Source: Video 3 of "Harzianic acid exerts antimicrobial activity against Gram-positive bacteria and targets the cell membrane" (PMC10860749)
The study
The authors test harzianic acid on bacteria and study how it acts. One method is dynamic bacterial morphology imaging: living Bacillus subtilis cells are filmed during treatment, and the changes in membrane and nucleoid signal along a cell are compared between compounds.

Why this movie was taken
It is a comparison movie with a known antimicrobial, nisin, at 2.5 times its minimum inhibitory concentration. Companion movies show cells given 1% DMSO (control) or harzianic acid. The cells are B. subtilis strain 168 on an agarose pad with LB medium. Red is FM4-64 (cell membrane); green is SYTO-9 (nucleoid). Single panel, both colours merged, spinning disk confocal time lapse, one image every 3 min up to 30 min; the clock is printed at top left. In the protocol, treatment is added after the second image; how the printed clock relates to that moment is not stated. Scale bar 5 µm.

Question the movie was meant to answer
Do the membrane signal, the nucleoid signal and the length of the cells change during nisin treatment, and if so when and how?

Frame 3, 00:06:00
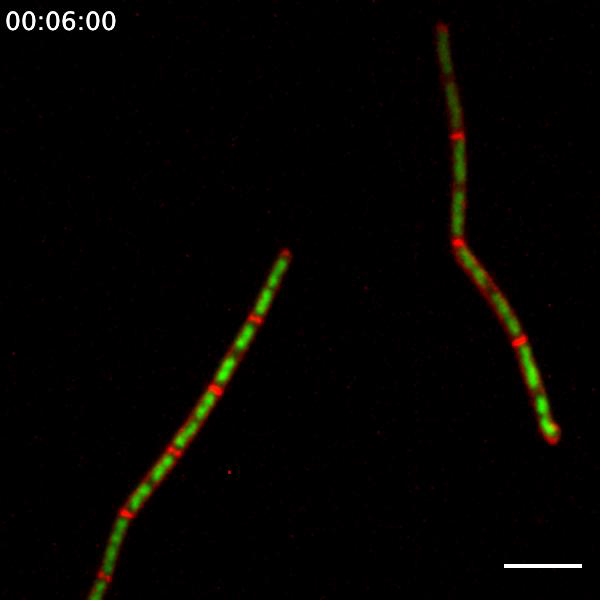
These are Bacillus subtilis rods growing as chains, in which sister cells finish a cross-wall but stay joined until wall hydrolases cut them apart. Each cell elongates by inserting peptidoglycan built from lipid II, copies and segregates its chromosome, then divides between the sister nucleoids. Nisin is known to bind lipid II, which both blocks wall synthesis and assembles pores that collapse the membrane potential and leak ions, solutes and even a protein as large as GFP (PMC10913488). The film therefore asks how envelope, DNA and growth fail together.

At this point the cells look structurally intact. FM4-64 outlines continuous membranes and is strongest at the septa, where two membranes lie back to back; one septum in the left chain shows as two spots, probably an unfinished ring. Most compartments, roughly 4.5–7.5 µm between septa, hold two separated SYTO-9-stained nucleoids, some bilobed, as expected of cells replicating and segregating DNA in rich medium. Staining is weaker toward the upper end of the right chain, which could reflect uneven dye uptake, focus or early differences in cell condition. That chain's lower tip is hooked and slightly swollen, of unknown cause. Two images precede this one on the clock and treatment follows the second, so nisin was probably added within the last 3 min; both chains also jumped about 4 µm together, as if the pad had been disturbed. These are therefore probably cells just after addition, still growing about 4% per interval, not an untreated baseline.

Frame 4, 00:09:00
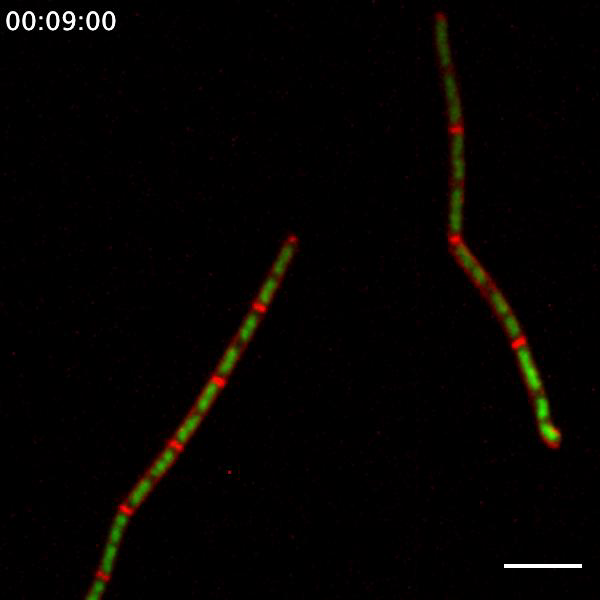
The cells are still elongating, so wall synthesis and turgor have not failed yet. Both chains lengthen by about 4% in 3 min, and the gain is spread over nearly every compartment, as expected when peptidoglycan is inserted along the side walls. That corresponds to a doubling time of very roughly 50 min. Nisin, if already present, has not yet trapped enough lipid II or opened enough pores to stop growth.

FM4-64 still outlines continuous envelopes. The septum nearest the left chain's free end, unevenly stained before, now reads as a fuller band, perhaps a cross-wall closing. In the right chain's third compartment the lower nucleoid looks more clearly two-lobed, which fits continuing segregation.

SYTO-9 falls most in the cells toward the left chain's free end, while the right chain's hooked end stays bright. Uniform bleaching alone would not do that; focus drift, dye redistribution or early ionic changes could. Since the nucleoids keep their shape and the cells keep growing, this is not evidence of lysis.

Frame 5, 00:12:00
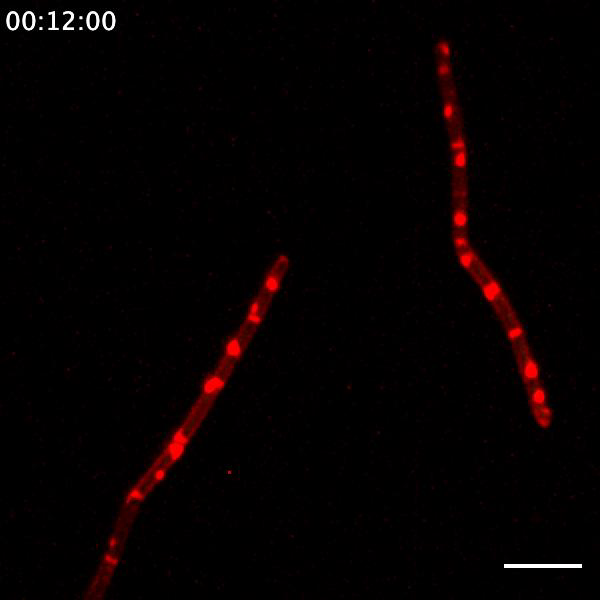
The cells have lost turgor and growth has stopped: nearly every compartment is shorter, and both chains have shrunk by about 12% within 3 min, reversing their elongation. The peptidoglycan wall is elastic and normally stretched by turgor, so this fits nisin-lipid II pores leaking ions and solutes, with water following; shortening of nisin-treated B. subtilis has been attributed to turgor loss before (PMC9249789). Nisin was probably added 6–9 min ago, so the collapse waited either for the drug to reach the cells or for enough pores. One cell, just below the left chain's bend, lags: it has stopped elongating at about 4.5 µm but has not shortened. The wall itself survives, since the rods stay joined and rod-shaped.

FM4-64 now gathers in large foci, many away from the septa, while side membranes stay continuous and at least as strongly stained as before. Relaxing walls probably leave excess membrane that folds inward; lipid II clustering, depolarisation or lipid phase separation can also produce such foci (PMC10913488).

SYTO-9 falls to about 3–4% of its previous signal, in the lagging cell too; weak bodies remain only in the lower right chain. This is probably loss of dye fluorescence, not of DNA: other membrane-active drugs dim SYTO-9 while DAPI still shows nucleoids (PMC9249789).

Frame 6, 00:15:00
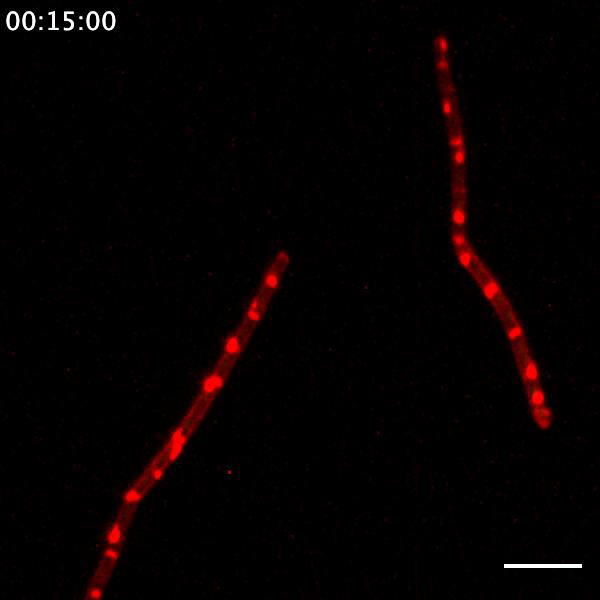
Collapse reaches a lagging cell in this interval, while the rest of both chains stays collapsed. Below the bend in the left chain, one compartment that was dim and held only small FM4-64 spots shortens by about 11%, to roughly 4.0 µm, and gains a large membrane focus about 1 µm from its septum; the next cell down also gains a focus. This repeats what their neighbours did earlier, so turgor loss and membrane gathering appear linked. Because septa isolate each cytoplasm, each cell probably fails when its own nisin-lipid II pores suffice.

Elsewhere the foci largely hold their places, suggesting stable folds or aggregates. Those compartments re-extend by only 1–2%, perhaps slight osmotic re-equilibration or drift, not clear growth.

SYTO-9 has not recovered: about 4% of the earlier signal remains, as faint bodies near the old nucleoid positions. The lagging cell had lost its stain before this shortening, so SYTO-9 loss need not follow turgor collapse. Early depolarisation or ionic change is a likely reason: the protonophore CCCP also dims SYTO-9 within minutes while DAPI still shows the DNA (PMC9249789).

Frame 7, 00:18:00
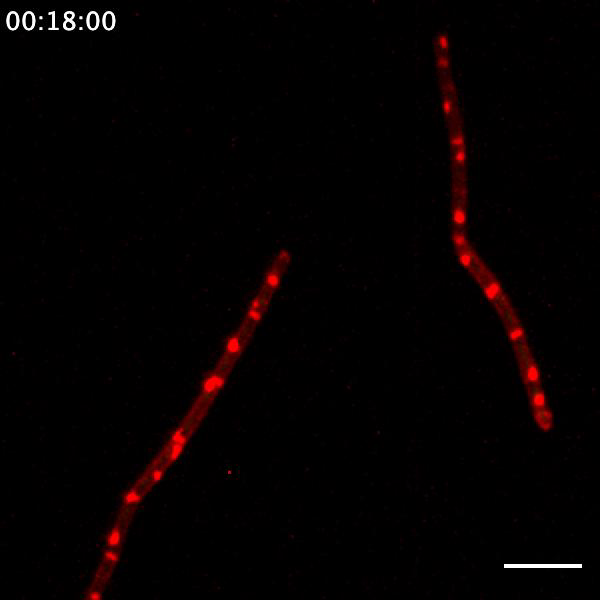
The cells are now in a stable collapsed state: turgor does not return, growth does not resume, and no further measurable compartment fails. The lagging cell below the left chain's bend stays short, so its contraction was complete within about 3 min, like its neighbours'.

Both chains lengthen again by only about 1%, spread along their length and well below the roughly 4% per interval before collapse. A second small gain in the same direction makes pure drift less likely, but it is near the measurement limit. Slow osmotic re-equilibration or passive wall relaxation is a better guess than renewed peptidoglycan synthesis.

Nearly all FM4-64 foci keep their positions, probably as anchored folds or aggregates. Two clusters in the left chain now separate into paired spots, by slight remodelling or a small focus change. Side membranes remain continuous, without visible lysis. SYTO-9 stays at a few per cent of its former signal, yet this remnant still lies along the cell axis at the old nucleoid positions, clearest in the right chain's lower cells. The nucleoids are therefore probably still in place but barely stained, while their fine structure is unreadable.

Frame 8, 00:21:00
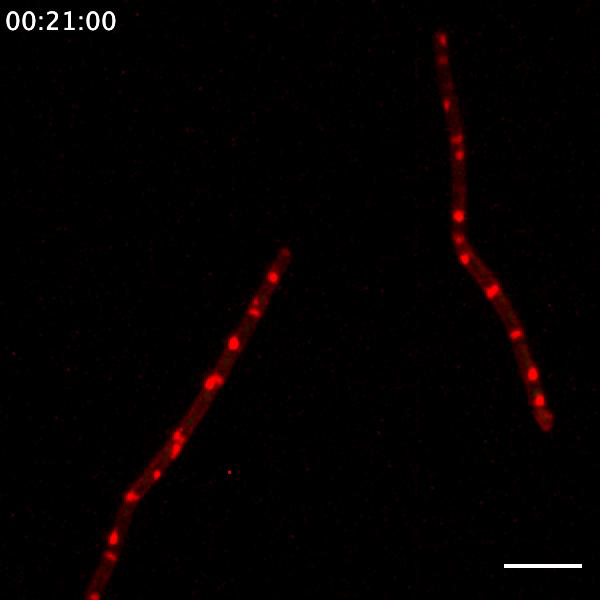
The cells remain collapsed, but their envelopes keep relaxing slowly. Both chains lengthen by about 1% again, with the gain shared among most compartments. This third small step in the same direction makes a real, slow re-extension likelier than drift. Since it runs at about a quarter of the pre-collapse rate, and turgor shows no rebound, I still favour osmotic re-equilibration or wall relaxation. Residual wall enzyme activity cannot be excluded.

Nearly every FM4-64 focus holds its place relative to its neighbours, so the gathered membrane is not dispersing. FM4-64 dims by about a fifth along both chains at once, probably through bleaching or focus, because no cell changes shape with it. The right chain's hooked tip dims too but keeps its rounded outline and internal spot, so nothing suggests that dye has newly entered there.

The faint SYTO-9 remnant neither grows nor fades and still sits at the old nucleoid positions in both chains. Dye is not visibly re-entering, and the DNA has probably not spread through the cells, though this weak signal cannot show whether it is intact.

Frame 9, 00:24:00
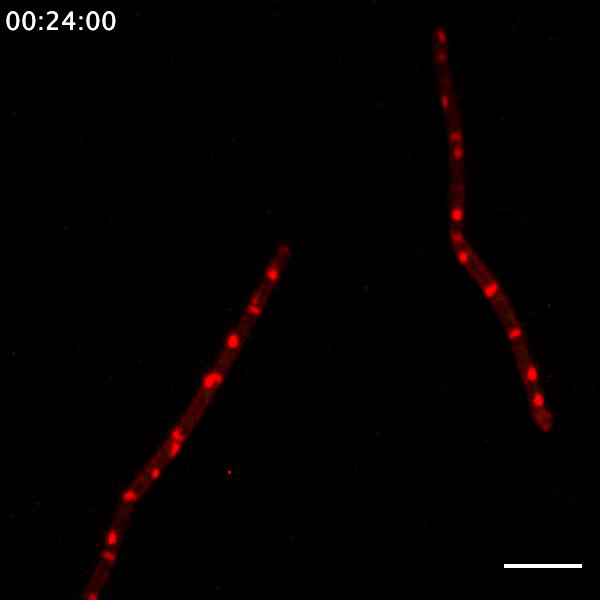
The cells stay collapsed while their walls keep re-extending very slowly. Both chains lengthen by a further 0.6–0.9%, the fourth small step in the same direction, and the gain is shared along most of the chain. The gap between the chains does not widen, so uniform swelling of the pad is an unlikely cause. In total the cells have regained perhaps a third of the length they lost, without the fast rebound expected if turgor had been restored. That still fits slow osmotic re-equilibration or wall relaxation, probably with nisin-lipid II pores still preventing real recovery.

The FM4-64 foci travel with the slowly extending envelope and neither merge nor disperse. The cells apparently do not need to draw on this gathered membrane for so small an extension, or cannot because it is anchored. The right chain's hooked tip keeps its rounded outline. SYTO-9 remains a barely detectable remnant at the old nucleoid positions, so the DNA probably stays in place, and no cell visibly lyses.

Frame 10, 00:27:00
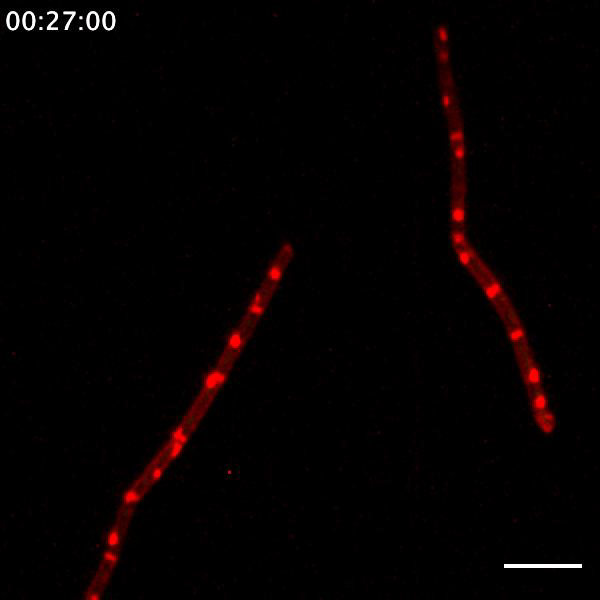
The cells remain collapsed, and the slow re-extension continues without becoming a recovery. The chains lengthen by roughly another 0.6–0.9%, a fifth small gain with no acceleration, which fits passive wall relaxation or slow osmotic re-equilibration better than restarted peptidoglycan synthesis.

FM4-64 now reads about a third brighter along the side membranes of both chains, and many foci look slightly fuller. Because walls and foci brighten together in every cell, a focus or detection change is likelier than dye entering newly exposed membrane; cells in the companion harzianic acid film show similar swings in brightness. The lasting foci show that the gathered membrane has not flattened back into the envelope.

The right chain's hooked tip still shows a rounded outline with a small internal spot, so its membrane has kept the same arrangement since the collapse. SYTO-9 remains a faint remnant at the old nucleoid positions, which suggests that the DNA is held in place although it is barely stained, and no cell visibly lyses.

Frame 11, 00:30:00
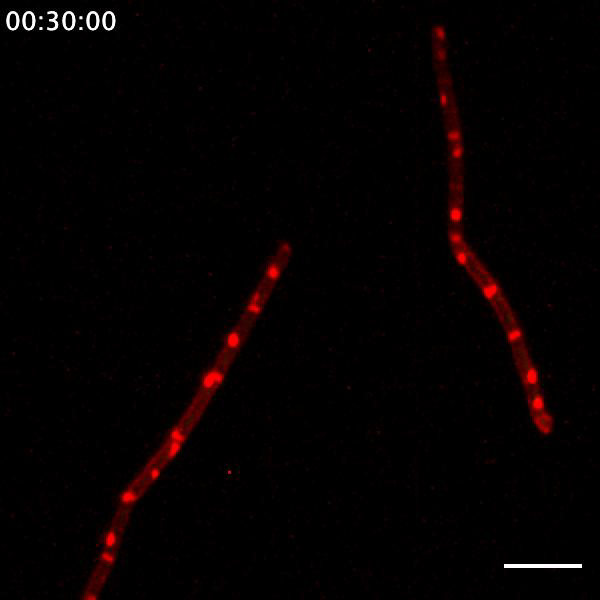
The cells end the film collapsed but not lysed, still re-extending without recovering. Both chains gain only about 0.5%, a sixth small step near the measurement limit. The shared sideways shift of both chains is drift, not movement. Passive wall relaxation or slow osmotic re-equilibration remains likelier than renewed peptidoglycan synthesis, since most of the length lost in the collapse is still missing.

FM4-64 shows a continuous membrane along both flanks of many compartments, so collapse gathered some membrane into foci without stripping the rest from the envelope. The foci keep their order and spacing, the hooked band midway along the left chain keeps its notch, and the right chain's tip keeps its outline and internal spot. The folded membrane is thus fixed once formed, and the swings in FM4-64 brightness during the collapsed phase were probably imaging changes.

SYTO-9 leaves only a few per cent of its signal, but taken over the whole collapsed phase this remnant forms compact bodies where the nucleoids lay. The DNA therefore probably remains in the cells and in order. Nisin thus probably stopped growth through abrupt permeabilisation; DNA integrity and cell viability remain unknown.

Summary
*Bacillus subtilis* rods keep their peptidoglycan wall stretched by turgor and elongate by adding lipid II-derived material. Nisin is known to bind lipid II, blocking wall synthesis and forming membrane pores. It was probably added between 03:00 and 06:00. At 06:00 the chained cells have continuous FM4-64-stained membranes, sharp septa and separated SYTO-9-stained nucleoids. By 09:00 they have lengthened about 4%, so growth continues, although SYTO-9 fades in many cells, most at the left chain's free end. By 12:00 almost all cells have failed together: the chains are about 12% shorter, large membrane foci have formed, and only 3–4% of the nucleoid signal remains. Abrupt permeabilisation and turgor loss, followed by infolding of excess membrane, is the likeliest cause. One lagging cell contracts and gains its large focus by 15:00. From 18:00 to 30:00 the foci persist in order, the walls hold without visible lysis, and the chains slowly re-extend, regaining roughly 40% of the lost length. Passive relaxation or osmotic re-equilibration is likelier than renewed growth, but neither was tested.

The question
All three change, mainly between 09:00 and 12:00. FM4-64 shifts from outlines and septal bands to large, stable foci, with continuous side membranes remaining. SYTO-9 falls unevenly by 09:00 and almost vanishes by 12:00; the remnant lies in faint bodies at the old nucleoid positions, so dye fluorescence was probably lost, not DNA, as shown for other membrane-active drugs (PMC9249789). Length rises about 4%, drops about 12%, then climbs slowly, ending about 4% below 06:00. In the DMSO film cells lengthen 30–40% in 30 min, SYTO-9 brightens and no such foci form, so the collapse is not caused by imaging or solvent alone. The answer is clear for what changes and for order within 3 min, but only two chains are seen. Collapse followed addition by probably 6–9 min.

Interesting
First, in about half the compartments a focus forms near midcell, close to the gap that separated sister nucleoids; others form beside septa or elsewhere. Nisin-lipid II may gather at future division sites, or membrane may fold where no DNA lies. Position: moderately sure; cause: a guess. Film FtsZ-GFP with labelled nisin, and repeat after FtsZ depletion.

Second, the lagging cell below the left chain's bend kept its SYTO-9 signal at 09:00, had lost it at 12:00 without shortening, and shortened only by 15:00. Depolarisation or dye loss may precede turgor collapse, with each cell failing separately. It is one cell here, but cells in the harzianic acid film also lose SYTO-9 one image before they shorten and form foci. Image a voltage dye, propidium iodide and length every few seconds.

Third, re-extension continues through six small steps. The trend is fairly sure, its cause unknown: wall relaxation, solute re-equilibration or residual wall synthesis. Compare fluorescent D-amino acid incorporation and osmotic-shock responses, and wash out nisin to test viability.

